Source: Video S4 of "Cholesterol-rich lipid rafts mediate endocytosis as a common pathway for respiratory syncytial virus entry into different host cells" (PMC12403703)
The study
The authors compare the routes by which several strains of respiratory syncytial virus (RSV) enter different human cell types, using entry inhibitors, fluorescence imaging and tracking of single virus particles.

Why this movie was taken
It is part of the live single-particle tracking, done in HEp-2 and A549 cells with either lipid rafts or cholesterol labelled. This one shows A549 cells (human lung cancer line) with cholesterol labelled. Red: RSV particles whose membrane carries the lipophilic dye DiD (the matching figure description gives strain A2, multiplicity of infection 50). Green: NBD-cholesterol, added to the cells before infection. Single panel, confocal time-lapse. The grey ball and coloured line appear to be a software marker and track for one followed particle, coloured by time (blue early, red late); the paper does not explain them. The printed clock runs from 0 to about 40 min; the frame interval is not stated. Scale bar 5 µm.

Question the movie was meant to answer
How do labelled virus particles move over time, and where are they relative to the cell and the cholesterol signal?

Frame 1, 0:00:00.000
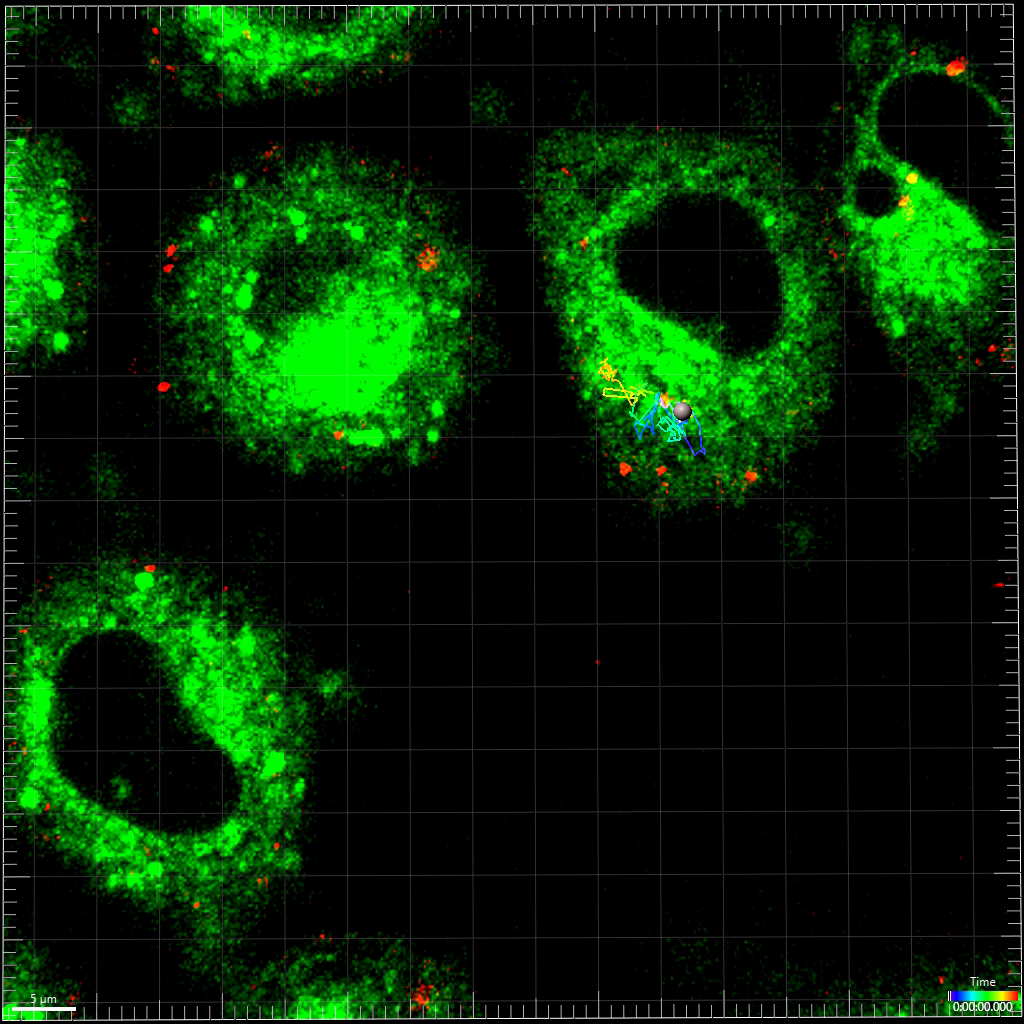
These A549 cells are meeting RSV, an enveloped virus that must fuse its membrane with a host membrane to release its genome. In other studies this happens at the cell surface or after uptake by endocytosis or macropinocytosis, and cholesterol-rich membrane often supports it. Tracking asks which compartments the particles visit. DiD reports viral envelope lipid, so it shows where that membrane is, but not by itself whether fusion has occurred.

The cells have already moved much of their NBD-cholesterol inside: it fills the cytoplasm, leaves the nuclei dark and concentrates in a dense mass beside the nucleus, probably Golgi and recycling endosomes. The bright round bodies are probably endosomes or lipid droplets. No sharp plasma membrane rim stands out.

Virus is already bound at clock zero. Many particles sit at cell margins, few lie on bare substrate, and some fall within the cytoplasmic outline, where one optical view cannot fully separate uptake from attachment above or below. The largest spots, about 1 µm across, are probably clusters. A few overlap cholesterol-rich bodies, which could mean shared membrane or mere proximity. The followed particle starts in cytoplasm below the nucleus; its pre-drawn track stays within this cell, near the juxtanuclear pool.

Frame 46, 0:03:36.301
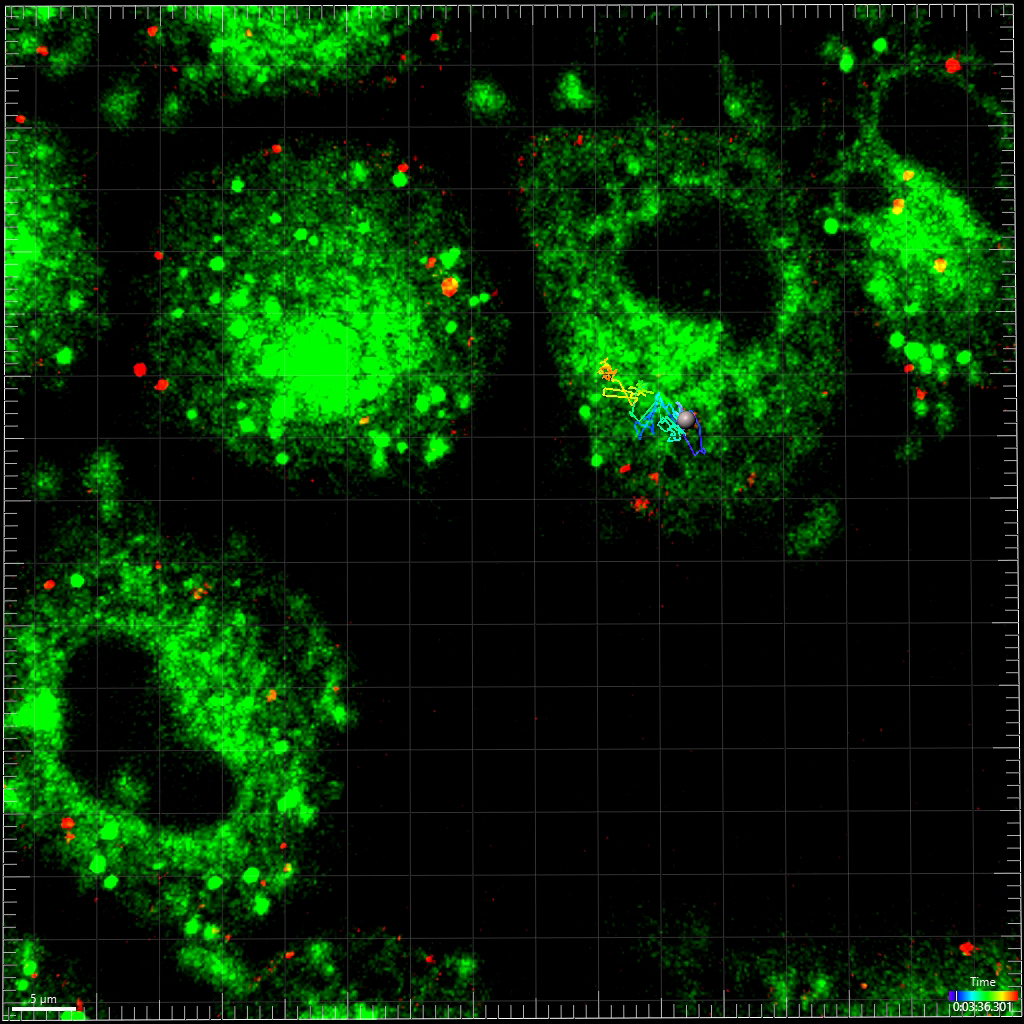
The cells keep trafficking the virus locally, with no mass movement inward yet. The followed particle moved about 3 µm toward the cell margin, then turned back and now lies less than 1 µm from its start. Such a reversal fits a vesicle pulled alternately by kinesin and dynein along microtubules, so it is probably inside an endosome, though diffusion within a confined space could also produce it.

In the neighbouring cell with the large dark vacuole-like spaces, two virus spots stay on the cholesterol-rich mass and a third joins them there. This persistence makes shared membrane more likely than chance overlap, but does not show fusion. Elsewhere, many particles remain at cell margins.

Round NBD-cholesterol bodies become more numerous, especially at the periphery, which could reflect endosome traffic or lipid droplet loading. However, the nuclei shrink or vanish while the cell outlines spread, so the focal plane probably sank toward the substrate, and some bodies may simply have come into view.

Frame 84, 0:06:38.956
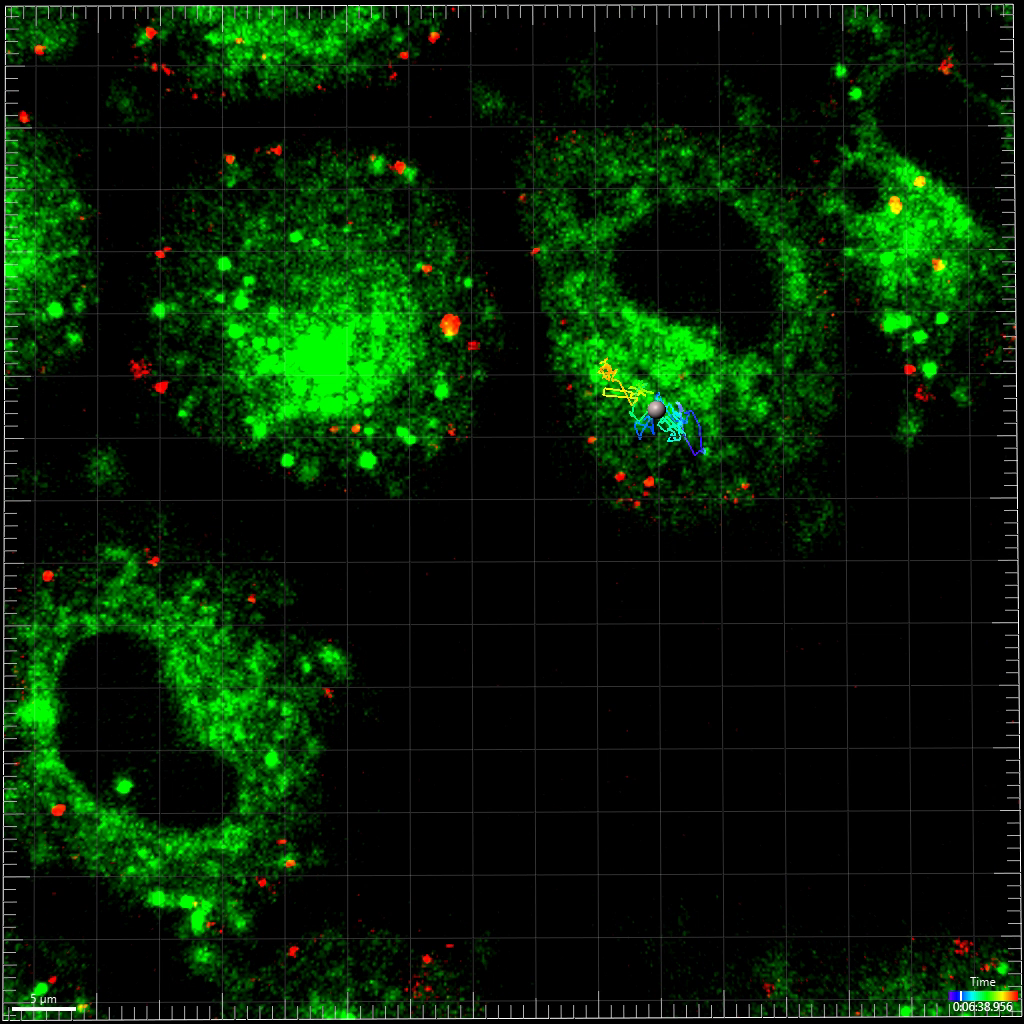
The virus is still moving in short local steps, with no collective shift toward the nucleus. The followed particle dwelt near its starting region for most of these three minutes, then late on stepped about 2 µm to the juxtanuclear side. A pause followed by a step fits a vesicle intermittently engaging motors, probably dynein, but the move is too short to exclude confined diffusion.

In the neighbouring cell, all three virus spots remain on the cholesterol-rich mass, moving about 1 µm or less. This favours retention in, or attachment to, that compartment, perhaps sorting endosomes, without showing fusion. On the rounded cell, the large cluster slides about 3 µm along the margin rather than inward, still touching cholesterol signal; surface drift or peripheral endosome movement would both explain it. Other margin particles hardly move.

All the cells now lose NBD-cholesterol signal together and smoothly, by about a fifth to a quarter. Photobleaching or sterol leaving the cells would both do this, and faint cell edges dropping below visibility would make outlines seem to contract and nuclear gaps widen. Distinct round bodies in the lower cell thin out faster than this at the end, so they probably move or leave the focal plane; their earlier increase should not be read as droplet loading.

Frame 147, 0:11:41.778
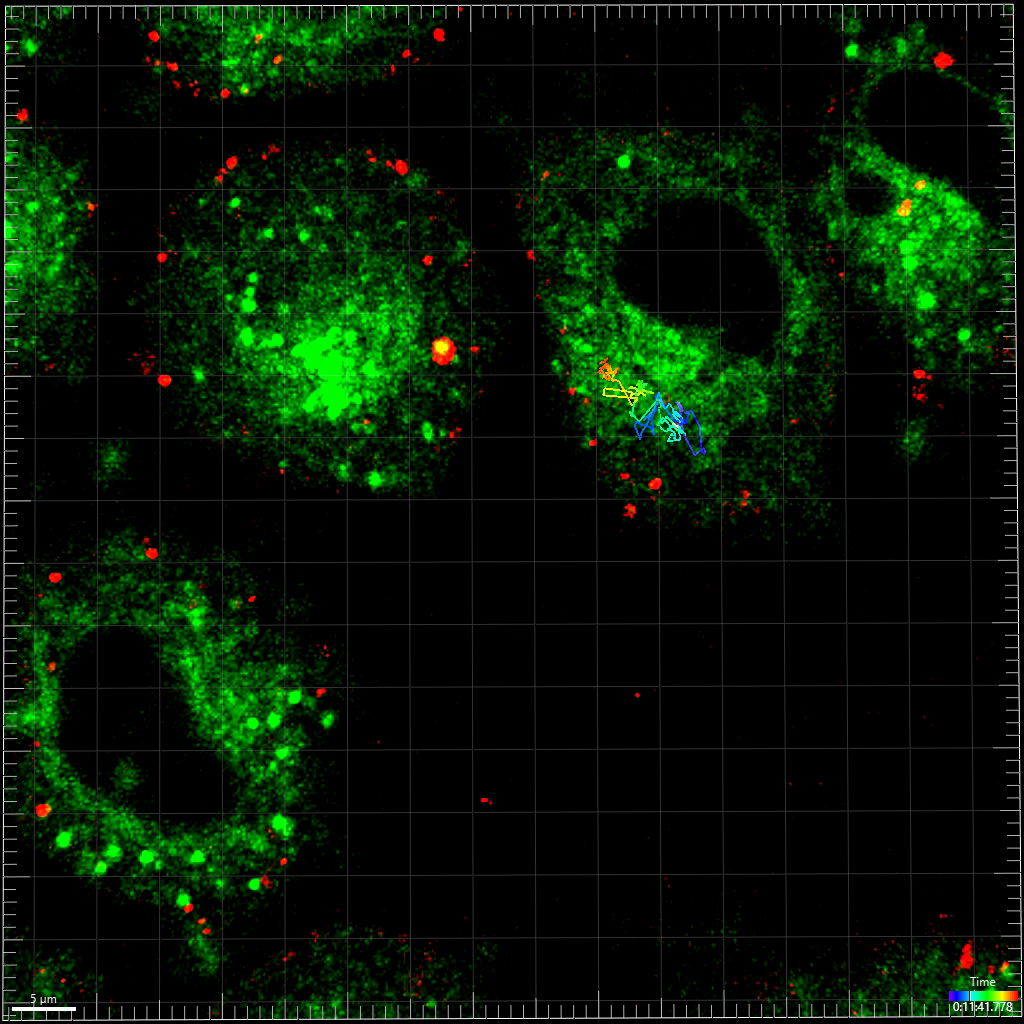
Most of the virus is still held at or near the cell edge almost 12 minutes in. Margin particles on the rounded cell barely move, so the slow step there is probably uptake or transport rather than attachment. Isolated spots appear briefly over bare substrate, suggesting that some unbound virus still drifts past.

The followed particle ranges more widely than before, reaching nearly 4 µm from its start on the lateral side by about eight minutes, then working back to within about 2 µm. A round trip like this fits either a vesicle switching motors or diffusion within a larger confined area; the marker's absence now is only a detection gap. In the neighbouring cell, two virus spots stay on the cholesterol-rich mass, while the third has gone. It may have left the optical plane, or its DiD may have spread into host membrane; the frames cannot tell these apart.

The rounded cell's large cluster slid about 2 µm along the margin. The small NBD-cholesterol contact at one edge faded by about ten minutes, then a bright body overlapped the opposite edge and later the centre, so successive bodies may be passing the virus rather than sharing its membrane.

The lower cell roughly doubled its distinct peripheral cholesterol bodies while overall NBD signal kept falling in every cell. Bleaching cannot add bodies, so local vesicle movement or a small focus change probably contributes.

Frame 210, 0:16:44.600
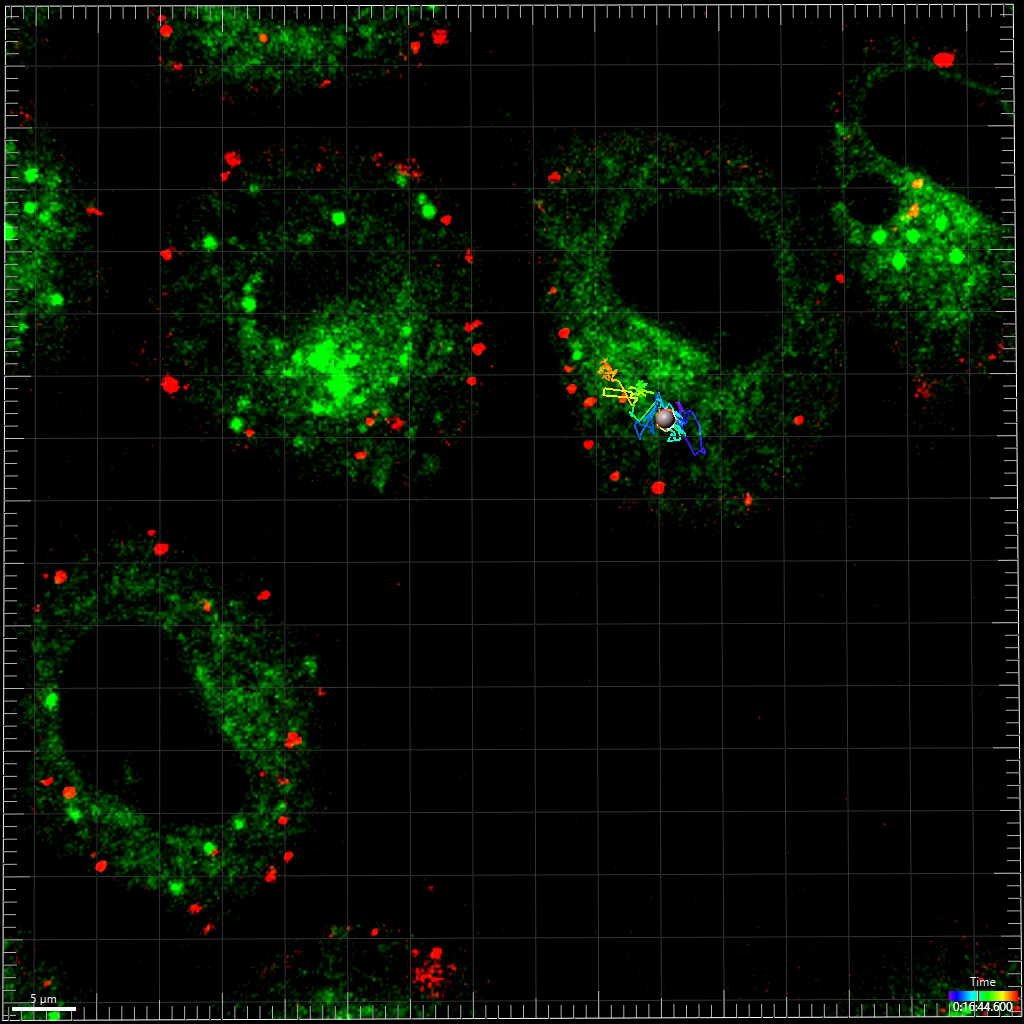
The rounded cell's large virus cluster has parted from its cholesterol-rich body, which supports two separate objects rather than shared membrane. The cluster briefly looks like a disc of specks beside that body, then is compact again within about a minute, so the specks were probably a focus or detection effect and not dispersal. It then leaves the body behind and travels about 5 µm further round the cell in roughly a minute, between about 13 and 14 minutes. Over the next two minutes it wanders back inward, shrinks and fades into small specks just below the juxtanuclear mass. Surface drift or endosomal transport could produce this, and shrinkage alone shows neither disassembly nor fusion.

The followed particle lingers within about 2–3 µm of its start, so it is probably still confined or tethered. In the neighbouring cell, two virus spots remain on the cholesterol-rich mass, where several round bodies are now distinct.

NBD-cholesterol has roughly halved in the lower cell since the last note and falls in every cell, which fits bleaching or efflux. The rounded cell's nucleus reappears, probably because its overlying signal has dimmed or the focus has shifted. Virus spots along the margins become more conspicuous over the same minutes; more binding, clustering or focus could explain that.

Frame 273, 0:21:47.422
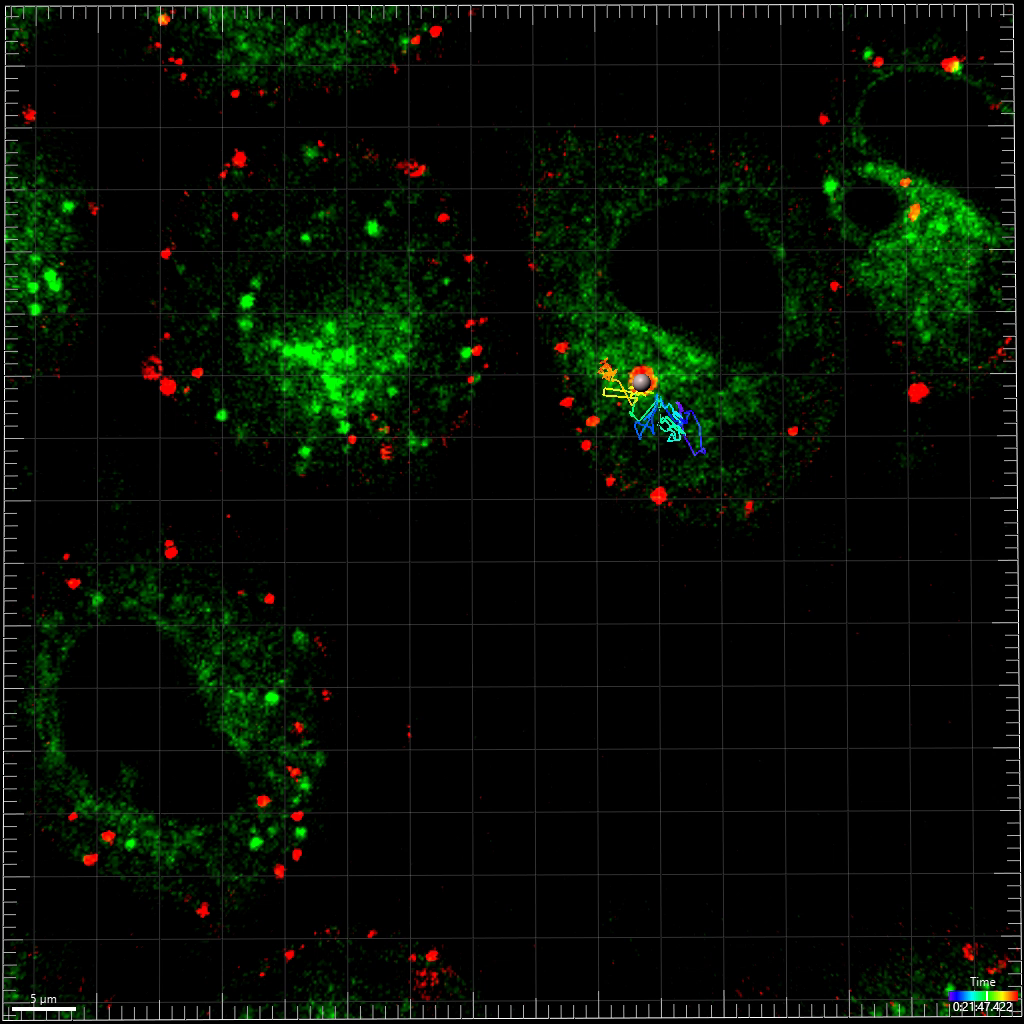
The followed virus ends up at the edge of the juxtanuclear cholesterol-rich pool and is then held there. It arrives in two abrupt shifts of about 2 µm each between about 17.5 and 18.2 minutes, the first sideways toward the lateral margin and the second inward to the pool, and stays for the remaining three and a half minutes. An endosome changing motors or microtubules could do this. However, each jump falls between two successive images, and a faint DiD spot had been glimpsed near that edge about a minute earlier, so the track may have passed from one virus spot to another. From about 18.7 minutes its DiD signal extends well beyond the marker, to about 2 µm across, perhaps because another virus-bearing compartment joined it, dye spread into the endosomal membrane, or its focus changed; none of these demonstrates fusion.

In the neighbouring cell, two virus spots remain on the cholesterol-rich mass even as most of its distinct round bodies disappear, so virus retention does not depend on those bodies staying visible. At that cell's far margin, a cholesterol body now partly overlaps a virus cluster.

Elsewhere virus remains mostly peripheral. On the rounded cell, specks gather beside a stationary margin spot, possibly loosely attached virus. The lower cell regains cholesterol bodies near margin virus while its nucleus barely changes, favouring local vesicle traffic over bleaching or focus alone.

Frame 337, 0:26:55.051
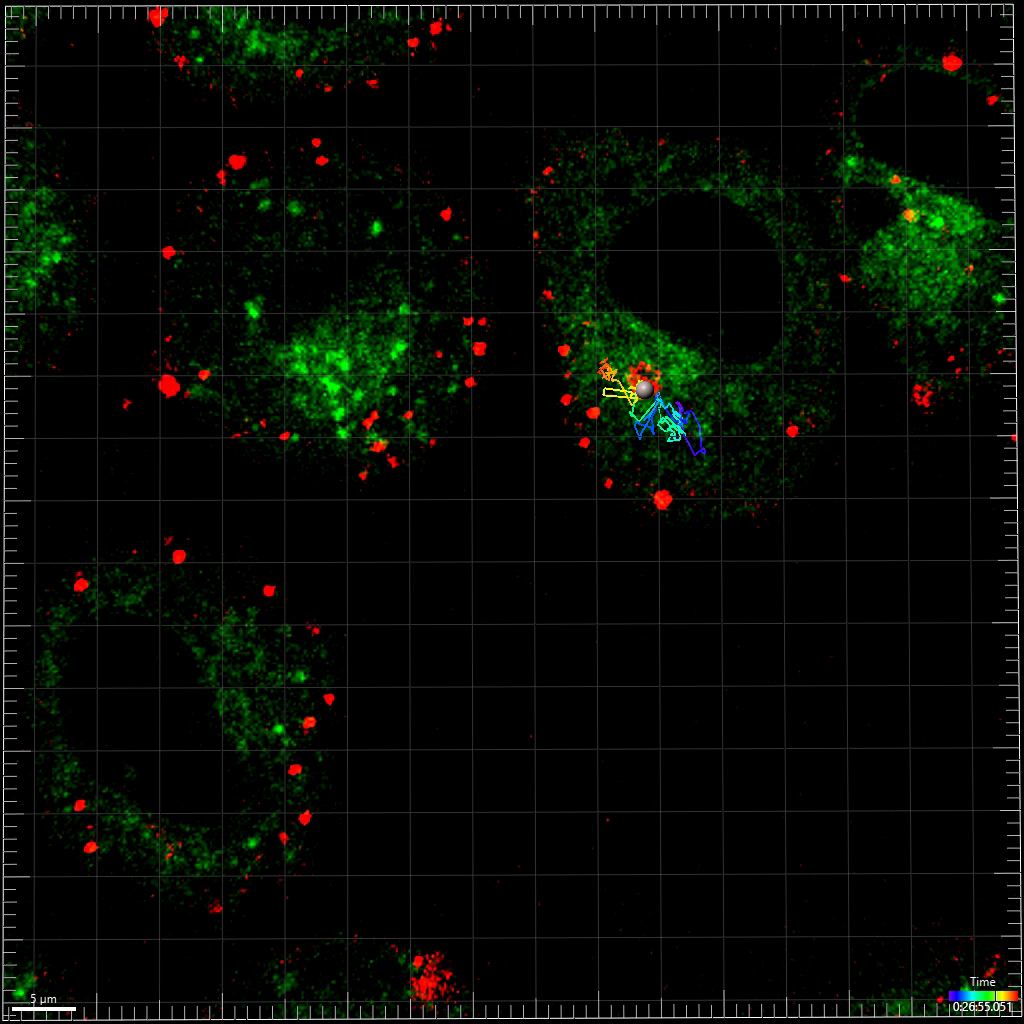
The cell now holds its followed virus at the edge of the juxtanuclear cholesterol-rich pool, where the tracked position stays within about 1 µm. Having stayed there about eight minutes, it has probably been captured in or tethered to a perinuclear compartment. Its extended DiD signal breaks into specks around the marker, which fits several virus-bearing vesicles but could also be one dim structure.

The rounded cell shows more virus spots between its juxtanuclear mass and the nearest margin, rising from about three or four to seven. At about 23 minutes a large DiD cluster, nearly 2 µm across, appears there, lasts under half a minute and is gone, leaving faint specks nearby. Such a short visit fits a cluster passing through the optical plane; uptake from that margin, cluster break-up or a focal shift could each explain the later spots. At its far margin, the specks beside the stationary spot disperse, supporting loose attachment.

Two virus spots remain on the neighbouring cell's mass, whereas its margin cluster has lost its cholesterol body. In the lower cell, a cholesterol body likewise touches margin virus only briefly. Peripheral overlap therefore looks mostly like passing contact, unlike the lasting association near the nucleus.

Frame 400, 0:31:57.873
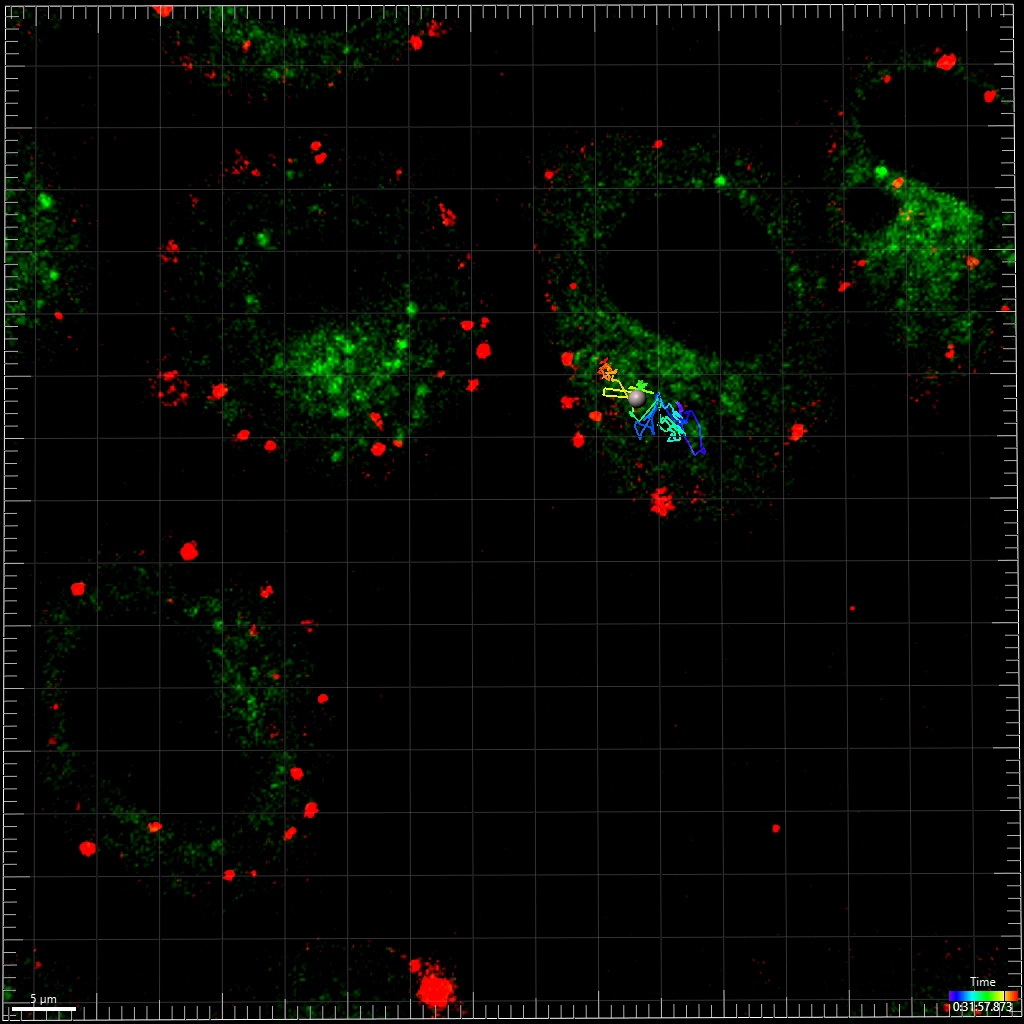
The virus body by the juxtanuclear pool fades from view, and the track that followed it becomes unreliable. Its extended DiD signal breaks into specks, is nearly gone by about 28.7 minutes, partly returns off-centre for about half a minute, then is lost. Dilution of DiD into endosomal membrane, as fusion would cause, is possible, but a signal that comes back fits departure from the focal plane better. Meanwhile the marker briefly sits on two neighbouring points at once, and at about 31 minutes jumps 2 µm to a small DiD spot already visible near the lateral margin, returning within a minute while that spot stays behind. This excursion is probably a switch between particles rather than transport.

On the rounded cell, the stationary margin cluster opens into a ring of specks, followed later by several spots along the same far margins. Meanwhile the large cluster on the lowest cell goes from speckled to compact. Focus or detection limits could produce both changes, so speckling need not mean that virus is dispersing.

Near the rounded cell's juxtanuclear mass, virus spots fall from about seven to four, weakening the case for steady uptake. One touches a cholesterol body for two to three minutes before that body disappears, again passing contact. In the neighbouring cell, one long-retained spot persists on the mass while the other dims.

